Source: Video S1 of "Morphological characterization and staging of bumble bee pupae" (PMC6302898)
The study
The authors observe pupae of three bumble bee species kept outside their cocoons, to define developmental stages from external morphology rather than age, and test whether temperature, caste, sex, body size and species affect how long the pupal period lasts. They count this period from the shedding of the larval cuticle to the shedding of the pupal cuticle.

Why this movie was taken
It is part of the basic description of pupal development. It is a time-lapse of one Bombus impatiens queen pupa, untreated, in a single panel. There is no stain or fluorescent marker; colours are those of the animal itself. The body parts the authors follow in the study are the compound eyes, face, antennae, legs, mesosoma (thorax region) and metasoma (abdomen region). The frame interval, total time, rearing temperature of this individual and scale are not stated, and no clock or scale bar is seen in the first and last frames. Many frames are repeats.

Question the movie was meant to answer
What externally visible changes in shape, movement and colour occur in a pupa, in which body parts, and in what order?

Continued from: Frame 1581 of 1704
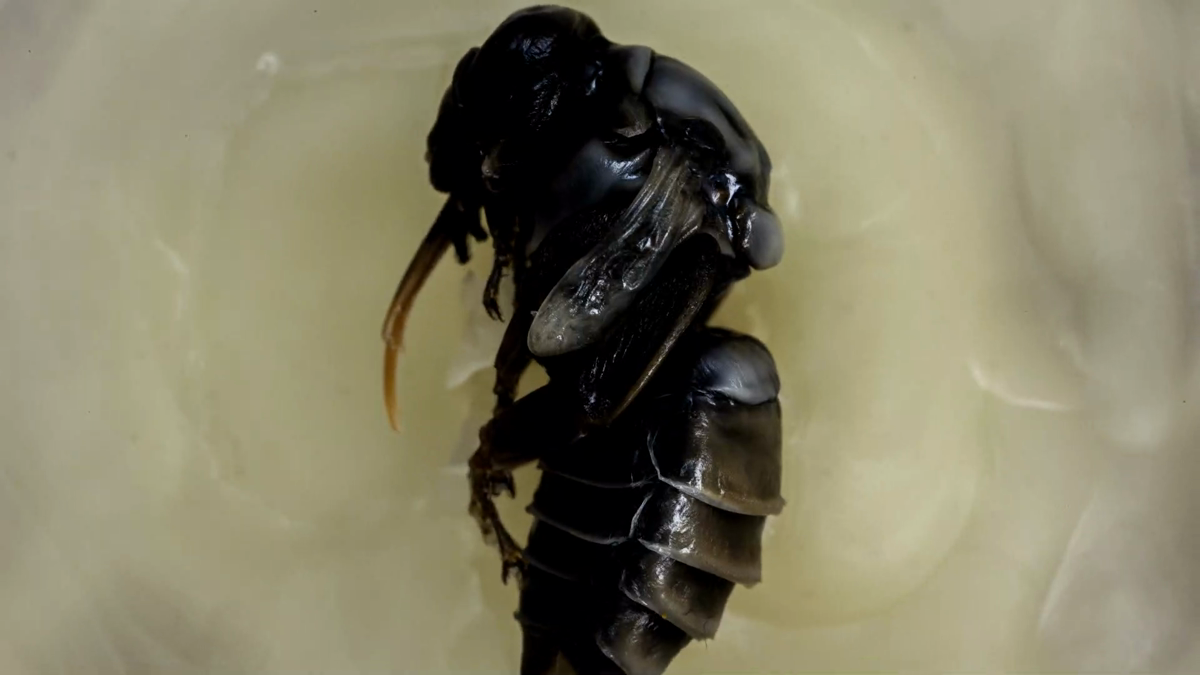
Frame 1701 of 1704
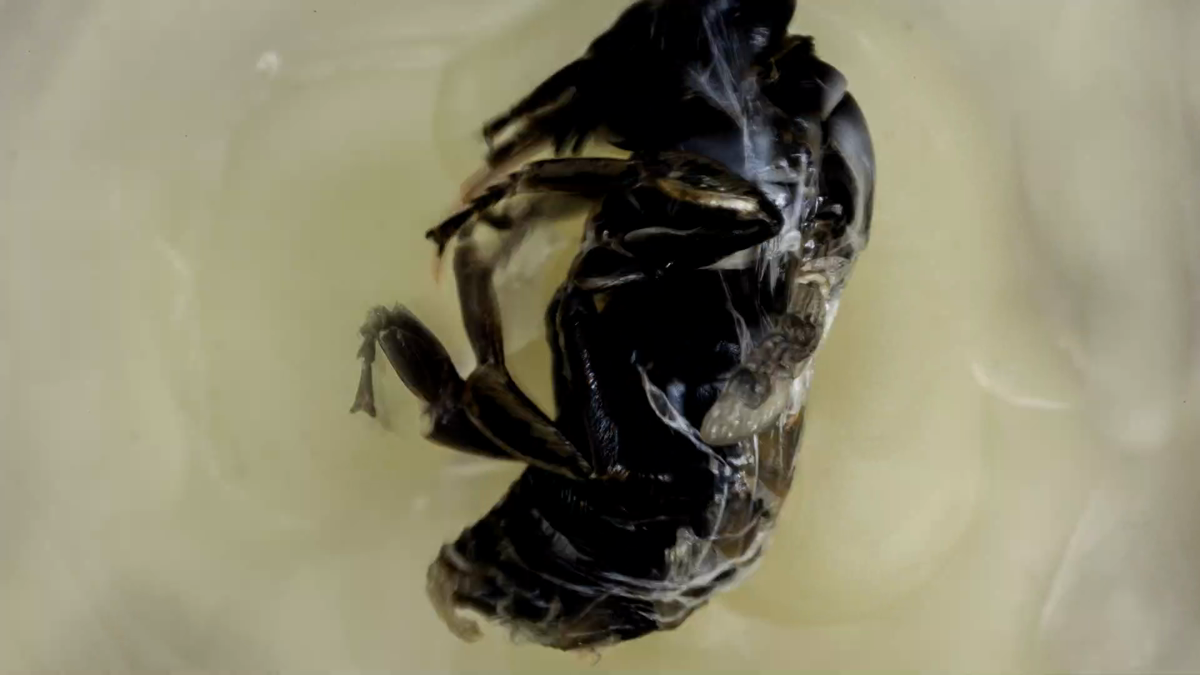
The pupa is now moulting into an adult, the event this study uses to end the pupal period. Loosened cuticle shows first on the metasoma: between about frames 1591 and 1624 whitish folds gather into a double band behind the second plate, and fine hair texture appears on the plates farther back. This is probably pupal cuticle slipping rearward as the metasoma stretches. Meanwhile movements become frequent: the head and mouthparts blur at frame 1600, a foreleg moves at frame 1621, and another leg swings forward by frame 1681. The wing pad creases further, consistent with its cuticle loosening and moulting fluid being lost.

The legs then work harder. A hind leg swings at frame 1690, and between frames 1687 and 1693 tawny hair fringes stand out on the hind tibia and a middle-leg segment that looked smooth before, so these hairs have probably been freed from the pupal cuticle.

The last change is abrupt. Between frame 1699 and frame 1701 the legs spread, the metasoma curls under the body, and whitish membrane strands cross the mesosoma and bunch around the metasoma. These are most likely torn pupal cuticle being worked backward by leg and abdominal movements, with haemolymph pressure probably helping to split it. In other insects, ecdysis-triggering and eclosion hormones activate this motor programme after ecdysteroid falls.

Membrane still clings and the wing remains crumpled, so neither complete shedding nor wing expansion is shown.

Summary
The pupa builds an adult inside a temporary cuticle, probably timed by ecdysteroid, using local programmes of growth, pigmentation and tanning. Its everted legs and short wing pads are colourless at frame 1. The metasoma turns from soft folds into overlapping plates by about frame 37, and the waist gap deepens by frame 217. Ommatidial cells then probably accumulate screening pigment: the eyes are faintly pink by about frame 145, tan by 289, red-brown by 433 and almost black by 580. A long, outwardly quiet interval follows, when adult cuticle is probably being laid down. Tanning starts at mesosomal seams and wing bases around frame 977, reaches the face by 1013 and the legs, claws and front of the metasoma by 1085, and blackens most of the body by 1365. Tarsal joints darken after about 1473, while the middle of the wing pad clears by 1581. Pupal cuticle gathers in folds on the metasoma by about 1600–1624, leg hairs stand free by 1687–1693, and an abrupt final change leaves the legs spread and torn membrane clinging to the body at 1701. Frame numbers give order, not hours.

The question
The movie answers partly: order is clear for one queen, but timing and variation are not. The metasoma and waist reshape first (frames 1–217), with a pink eye tint beginning in the same interval, then the eyes colour strongly (289–580). Mesosomal seams tan next (977–1049), with the face close behind (1013), followed by leg joints and foreleg claws (by 1085), broad leg segments, hind claws and metasomal plate margins (1151–1217), plate centres and antenna (by 1365) and finally tarsal joints (after 1473). Wing pads clear late, and movement becomes obvious by 1581–1681, overlapping the first loosening of pupal cuticle, before the legs spread at 1701. Only one side is seen, and the movie ends before complete shedding or wing expansion. Repeated frames and the missing interval prevent measuring durations.

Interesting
The top of the mesosoma and the first metasomal plate stay pale at frame 1365 while neighbouring cuticle blackens. This may show the adult yellow-hair pattern forming under pupal cuticle: in this species yellow-fated hairs lack melanin in late pupae and gain yellow pigment only after emergence (PMC9789693). I have low to moderate confidence, because the side of the mesosoma also bears yellow hairs but darkens here. Dissecting staged pupae would separate hair from cuticle colour, and comparing differently patterned species would test the link.

Seams, joints, claws and plate margins tan before plate centres (frames 977–1217). Hinges, hooks and muscle attachments may harden first, or their cuticle may simply be thicker. The dark claws on pale tarsal joints show that leg tanning does not simply travel from base to tip. The order is clear, but its function is a guess. Microindentation and laccase-2 staining could test it, and laccase-2 RNAi would test the enzyme's role.

The wing pad turns translucent along its middle, with base and tip paler, shortly before the moult (frames 1471–1581), perhaps because moulting fluid is resorbed. I have low to moderate confidence, since the darkened leg behind could contribute. Micro-CT or injected tracer dye would track the fluid.

